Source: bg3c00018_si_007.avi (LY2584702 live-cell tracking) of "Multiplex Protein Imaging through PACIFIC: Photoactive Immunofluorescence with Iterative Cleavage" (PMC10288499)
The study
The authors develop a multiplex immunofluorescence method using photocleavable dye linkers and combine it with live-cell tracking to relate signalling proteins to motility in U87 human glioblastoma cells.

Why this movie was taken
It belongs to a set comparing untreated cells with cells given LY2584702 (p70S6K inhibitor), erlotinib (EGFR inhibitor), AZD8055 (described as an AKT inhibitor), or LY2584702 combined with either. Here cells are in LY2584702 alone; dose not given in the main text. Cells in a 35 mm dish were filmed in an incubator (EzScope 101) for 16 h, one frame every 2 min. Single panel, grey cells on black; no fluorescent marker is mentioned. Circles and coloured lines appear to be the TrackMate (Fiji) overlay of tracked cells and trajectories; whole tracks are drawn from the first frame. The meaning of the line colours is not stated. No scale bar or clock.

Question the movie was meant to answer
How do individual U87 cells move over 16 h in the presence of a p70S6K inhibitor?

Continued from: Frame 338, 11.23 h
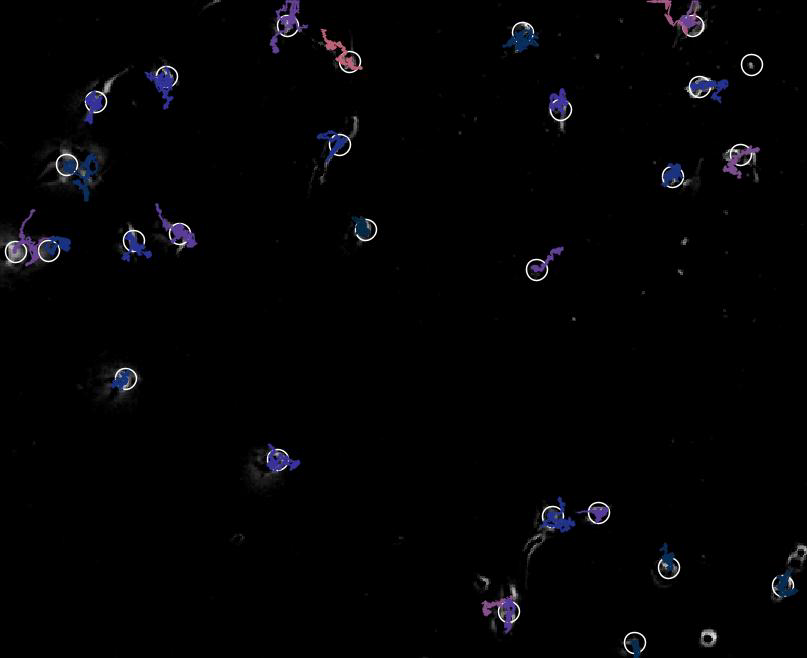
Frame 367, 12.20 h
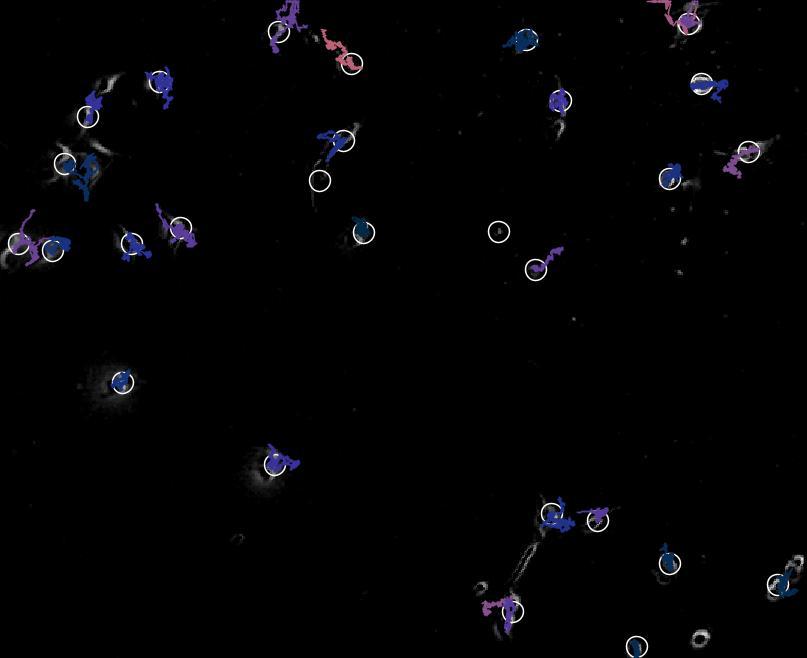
The polarised cell at the upper left crawls toward the doublet and leaves its long strand behind. Its body slides steadily by about 0.8 of a body width, mostly after 11.4 h, while the strand stays near its old site. By 12.0 h the strand loses its thin tip and shows two parallel edges, like the outline of a spindle-shaped cell, so it is more likely a separate neighbour than a trailing tail.

The doublet's sheet breaks up. By 12.0 h its diffuse skirt has thinned and a sharp edge forms on the side facing the arriving cell. That could be retraction or ruffling triggered by contact, but no touch is clear. The leftmost cell's skirt also shrinks late, into a curved rim.

At the lower right, the swelling in the long process becomes a lens-shaped body with two thin ends by about 11.7 h, then slides nearly a body width away from its supposed owner, toward the cell below. The owner hardly moves. A separate bipolar cell, drawn along its own axis by the grip of its lower end, explains this better than a process under tension. The formerly two-pronged cell creeps slightly toward its shortening upper process; the new marker on its lower process is a false detection, not a daughter.

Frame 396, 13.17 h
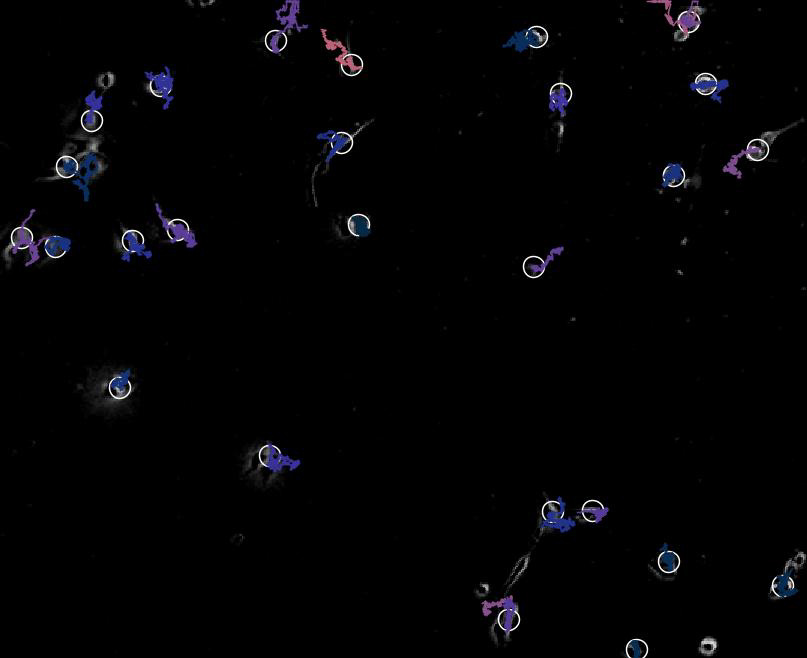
The two-edged strand above the upper-left polarised cell rounds up: it stays narrow until 13.0 h, then closes into a compact ring by 13.2 h, while the tracked body below barely moves. That confirms a separate, untracked cell. Adhesion loss with cortical contraction would explain the rounding; mitotic entry is possible, but no division is visible.

At the lower right, the bipolar cell squeezed between its neighbours creeps about half a body width further toward the lower one, its upper end still reaching back to the cell it left.

The formerly two-pronged cell lengthens its upper process, mostly after 12.8 h, as its lower one curves and sharpens. Its body stays put, as expected if opposed adhesions balance. By contrast, the cell at the far right draws out one long process and shifts nearly half a body width toward that tip. One dominant grip therefore probably gives travel, and two give a stalemate.

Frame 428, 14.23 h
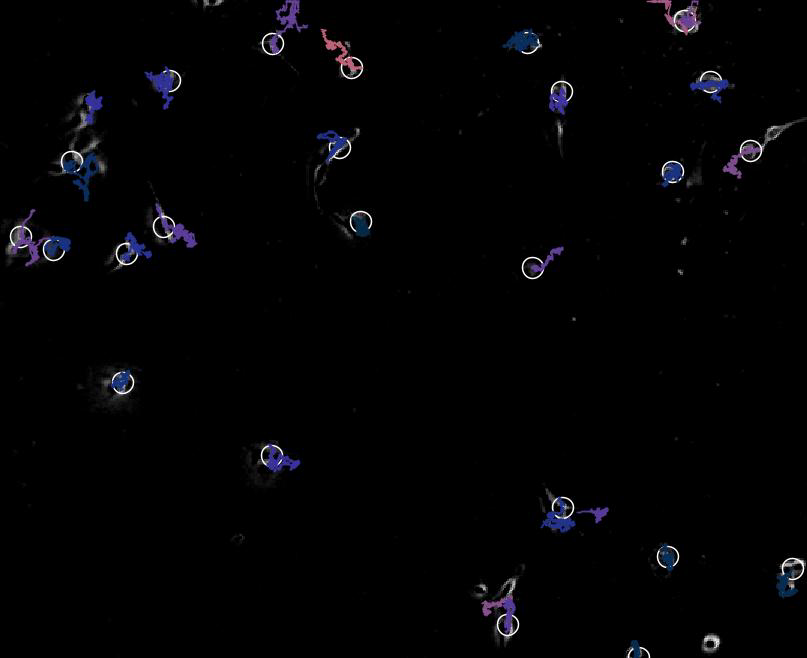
The lower-right bipolar cell breaks free and travels: it leaves its upper neighbour by about 13.7 h and closes on the lower one, moving about a body width with thin ends intact. Adhesion loss at the upper end probably let myosin draw it toward the remaining grip. Its former upper neighbour meanwhile is joined by the side neighbour, whose marker then disappears at contact.

The rounded upper-left cell keeps its ring until about 14.0 h, moves toward the cell below, and by 14.2 h is no longer round, apparently respread into an elongated patch. Nearly an hour of rounding would suit mitosis, but no daughters are resolved.

The formerly two-pronged cell shortens its upper process while its lower one, briefly retracted, regrows and curves toward the isolated cell beneath; its body barely moves. The far-right cell slips back while its long process persists as a lens-like swelling, possibly another cell, weakening my one-grip rule.

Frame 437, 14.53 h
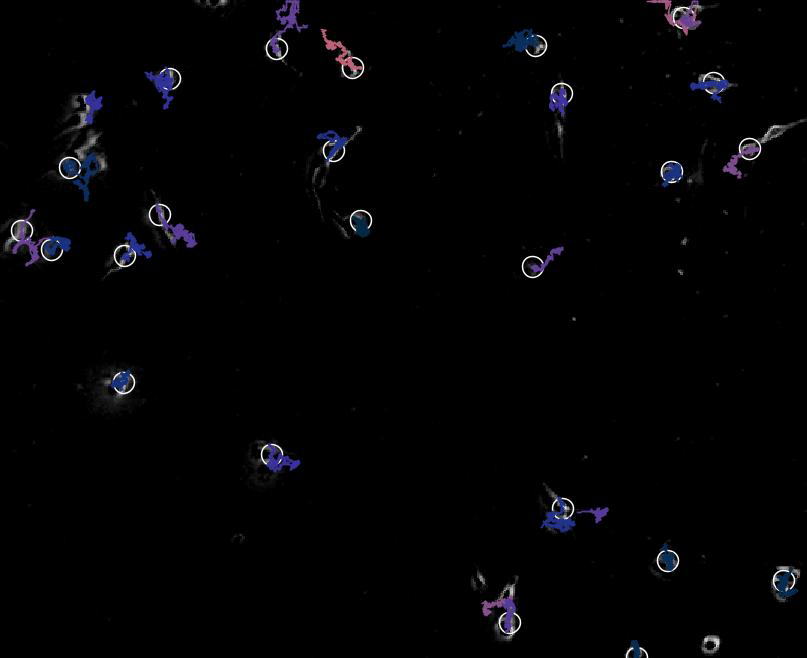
One cell makes a short bout of travel and then nearly stops. The cell at the inner end of the left-hand group advances about half a body width along its thin process toward the upper edge, mostly by 14.4 h; the process shortens as a faint strand is left behind. That fits myosin pulling the body toward a front grip while the rear detaches slowly, giving modest support to my weakened one-grip idea. Near the lower-right corner, a marker passes between two bodies pressed together, so its apparent shift does not show a cell crawling.

The formerly two-pronged cell creeps about a quarter of its width away from its upper process, which straightens and lengthens with its tip nearly fixed, as an anchored tether would.

Beside the bipolar cell, a compact, untracked ring becomes an elongated patch by 14.5 h, probably respreading, while the bipolar cell's upper end shortens. The isolated ring near the lower edge stays round, so these shape changes are individual rather than a dish-wide response.

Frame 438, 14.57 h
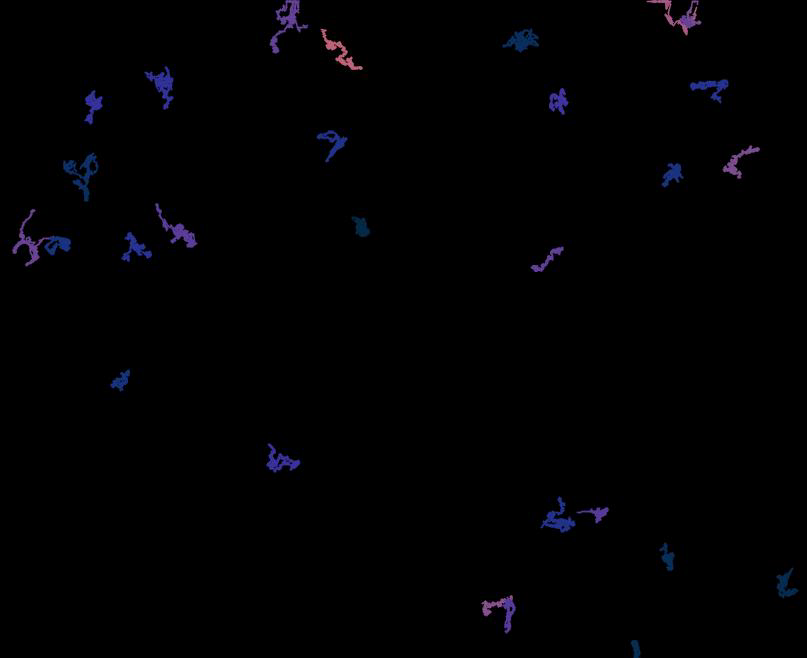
The cells cannot be observed at 14.57 h: every body, process and tracking circle disappears within one 2-minute step, just as at 9.03 h, when the cells returned one step later with their shapes intact. Attached, spread cells and the loose ring near the lower edge would not all die or detach together without leaving bodies or debris, so this is almost certainly another lost image, not a response to p70S6K inhibition. Whether the rounded cells respread, or the formerly two-pronged cell keeps pulling against its upper process, remains unknown here.

The uncovered paths do add something. The cell at the inner end of the left-hand group has a dense tangle with one straight leg toward the upper edge, and at 14.53 h it sat near that leg's tip. That fits long periods of local turning broken by a short directed run, probably when one adhesive front briefly dominates, though the path alone carries no timing.

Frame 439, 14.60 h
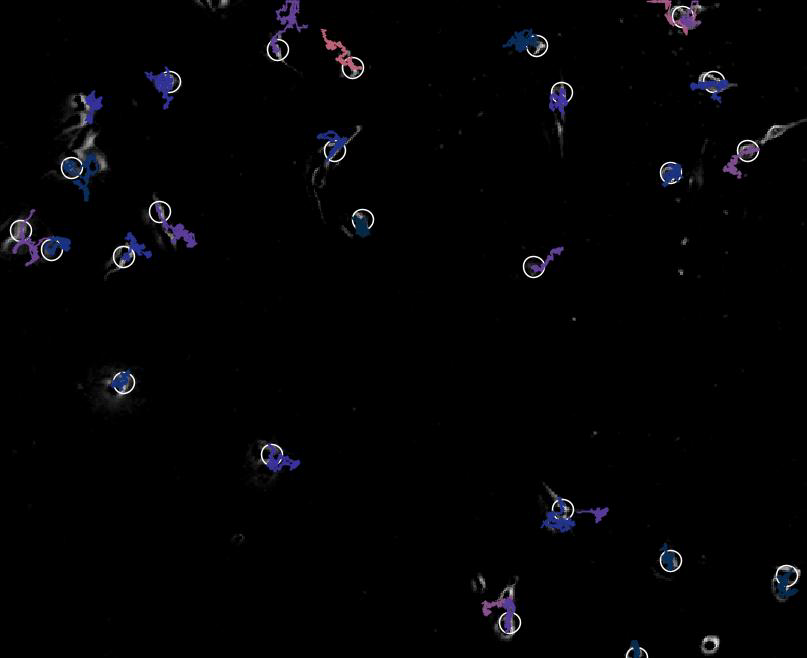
The cells reappear one 2-minute step later, still attached and in the same arrangement, so the blank at 14.57 h was a lost image and says nothing about p70S6K inhibition. No wave of rounding or new debris marks the gap.

Their individual shapes carry through too. The formerly two-pronged cell still holds its straight upper process and its long, curved lower strands, so its opposed grips probably remain engaged. The inner-end cell of the left-hand group sits near the tip of its straight path, with a faint strand still behind it, as slow rear release would leave. The patch beside the bipolar cell stays elongated while the isolated ring near the lower edge stays round, so the apparent respreading was not a one-frame artefact.

The uppermost cell of the left-hand group remains outlined but unmarked, which points to lost tracking rather than cell loss. Two minutes is too short to test whether any of these grips will produce travel.

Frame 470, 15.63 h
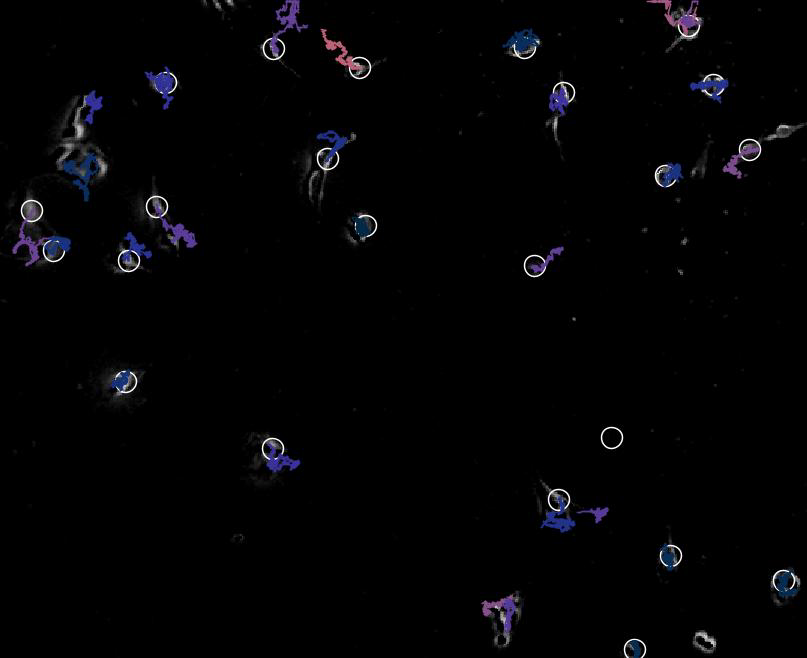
The isolated ring near the lower edge now appears to divide, the clearest candidate so far. It lengthens within minutes at about 14.9 h, a septum-like line splits its dark centre in two by 15.0–15.1 h, and a waist forms and holds to 15.6 h. The pair covers roughly a fifth more area than the round cell did, close to what one sphere split into two of the same total volume would cover. That sequence fits a rounded mitotic cell whose actomyosin ring pinches it into two daughters that have not respread. If so, p70S6K inhibition does not prevent cytokinesis here. The cell had been round since about 11 h, long for mitosis, and chromosomes cannot be seen without a DNA marker.

The leftmost cell crawls steadily toward the doublet by about a body width, while a faint, curved lamella spreads ahead of it, consistent with actin-driven traction. Its lower neighbour in the group withdraws its tail by 15.1 h with little travel.

The formerly two-pronged cell creeps about half a width toward its lower strands, its upper process shortening mainly after 15.3 h, as if that grip finally released. The patch beside the bipolar cell became ring-like again, so its respreading was brief.

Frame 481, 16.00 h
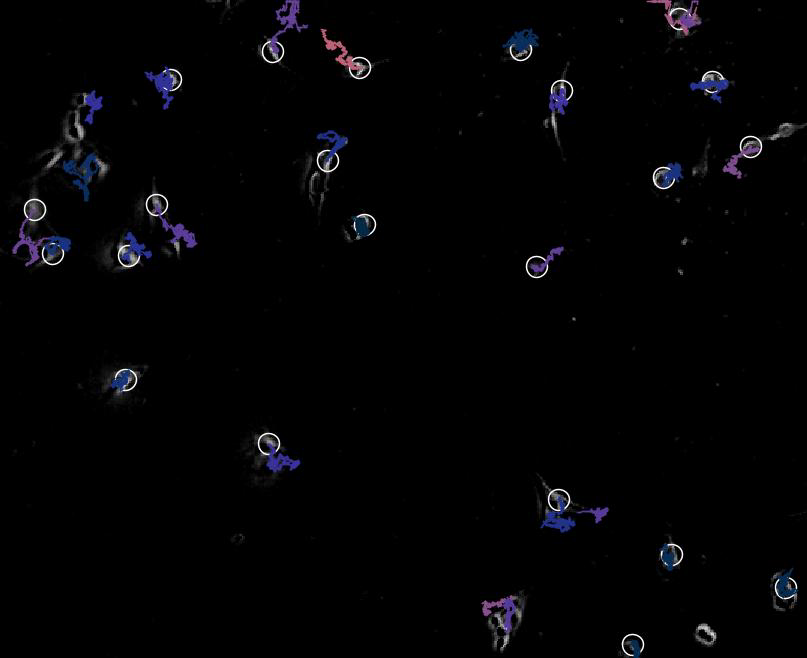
The lower-edge pair stays together at the end of the film. Its outer waist is visible to about 15.9 h and fills in by 16.0 h, but the body remains elongated, with two dark centres and about a fifth more area than the single round cell had at 14.7 h. Two daughters pressing together or turning would look like this; a furrow that relaxed is less likely, though it and two touching cells cannot be excluded, so cytokinesis under p70S6K inhibition is probable but not proven.

The formerly two-pronged cell loses the last trace of its upper process while its lower strands remain, yet its body barely moves. Releasing one grip is therefore not enough for travel; the remaining adhesions must also transmit traction. In the left group, the strand above the doublet closes into a narrow loop and loses its diffuse skirt, probably by lamella retraction, while the lower cell in that group spreads a skirt late, away from the inner end.

After 16 h these cells still remodel actively, mostly with little net travel. Whether p70S6K inhibition reduces their motility needs the untreated tracks.

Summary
U87 cells crawl when actin-driven protrusion, integrin grip, myosin contraction and rear release act in sequence. Here, presumably with p70S6K inhibited, cells protrude and retract repeatedly but rarely convert this into lasting travel. The pair near the upper edge separates within the first hour. The two-pronged cell withdraws both processes by 1 h, builds two new ones on another flank by 3.4 h and is bipolar by 4.8–5.7 h. It then creeps back and forth before losing its upper process by 16.0 h, probably because opposed adhesions balance. The isolated cell below the left group spreads and withdraws its skirt while hardly moving (3.2–7.9 h). The left-group doublet stretches, recoils within minutes at 7.0–7.1 h, then flattens into a sheet around 10.7–11.2 h. Late travel includes the lower-right bipolar cell (11.7–14.2 h), the inner-end cell of the left group (14.4 h) and the leftmost cell (by 15.6 h). All cells vanish at 9.03 and 14.57 h and return one frame later, so those are lost images.

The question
The movie partly answers it. Individual cells move in short, episodic bouts with frequent turns and backtracking. Of 16 cells followed throughout, the median ends about one body width from its start and only one ends more than two away; the typical displacement over one hour is a quarter of a body width. The separated upper-edge pair and the inner-end left-group cell travel furthest (0.0, 14.23 and 16.0 h). Speeds cannot be given without a scale, and marker losses or swaps, especially in the doublet, distort some tracks. The two control movies of the same set show longer, straighter paths, with hourly displacements roughly three to four times larger in body widths. That agrees with reduced motility under p70S6K inhibition but does not prove it: the control tracks could be measured only in part, each condition is one dish at a different image scale, cells may differ in spreading, and treatments are matched only by file order.

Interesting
Cells with two opposed processes often stall, as the two-pronged cell does at 5.67 and 14.23 h. Balanced traction could limit migration more than lack of protrusion. Confidence is moderate for stalling and low for the mechanism, since the body barely moved when the last upper process was lost at 16.0 h. Traction force microscopy with a paxillin reporter, plus laser cutting of one process, would test it.

More cells show long processes or spindle shapes at 14.23–16.0 h than at 0.0 h. This could be gradual spreading after plating, or slow adaptation to the drug: LY2584702 also partly inhibits S6K2 in glioblastoma cells, and loss of S6K2 raises the receptor AXL (PMC11342319). Confidence is low to moderate, because faint processes may be missed and some were probably separate cells. Shape scoring in matched untreated cells and phospho-AKT and AXL staining over time would separate these.

The ring near the lower edge, round since about 11 h, lengthens at 14.9 h, gains two dark centres by 15.1 h and covers about a fifth more area to 16.0 h, as one sphere splitting into two would. Cytokinesis is the likeliest reading, after unusually long rounding; a relaxed furrow or two touching cells remain possible. Confidence is moderate; longer filming with histone and membrane reporters would decide.

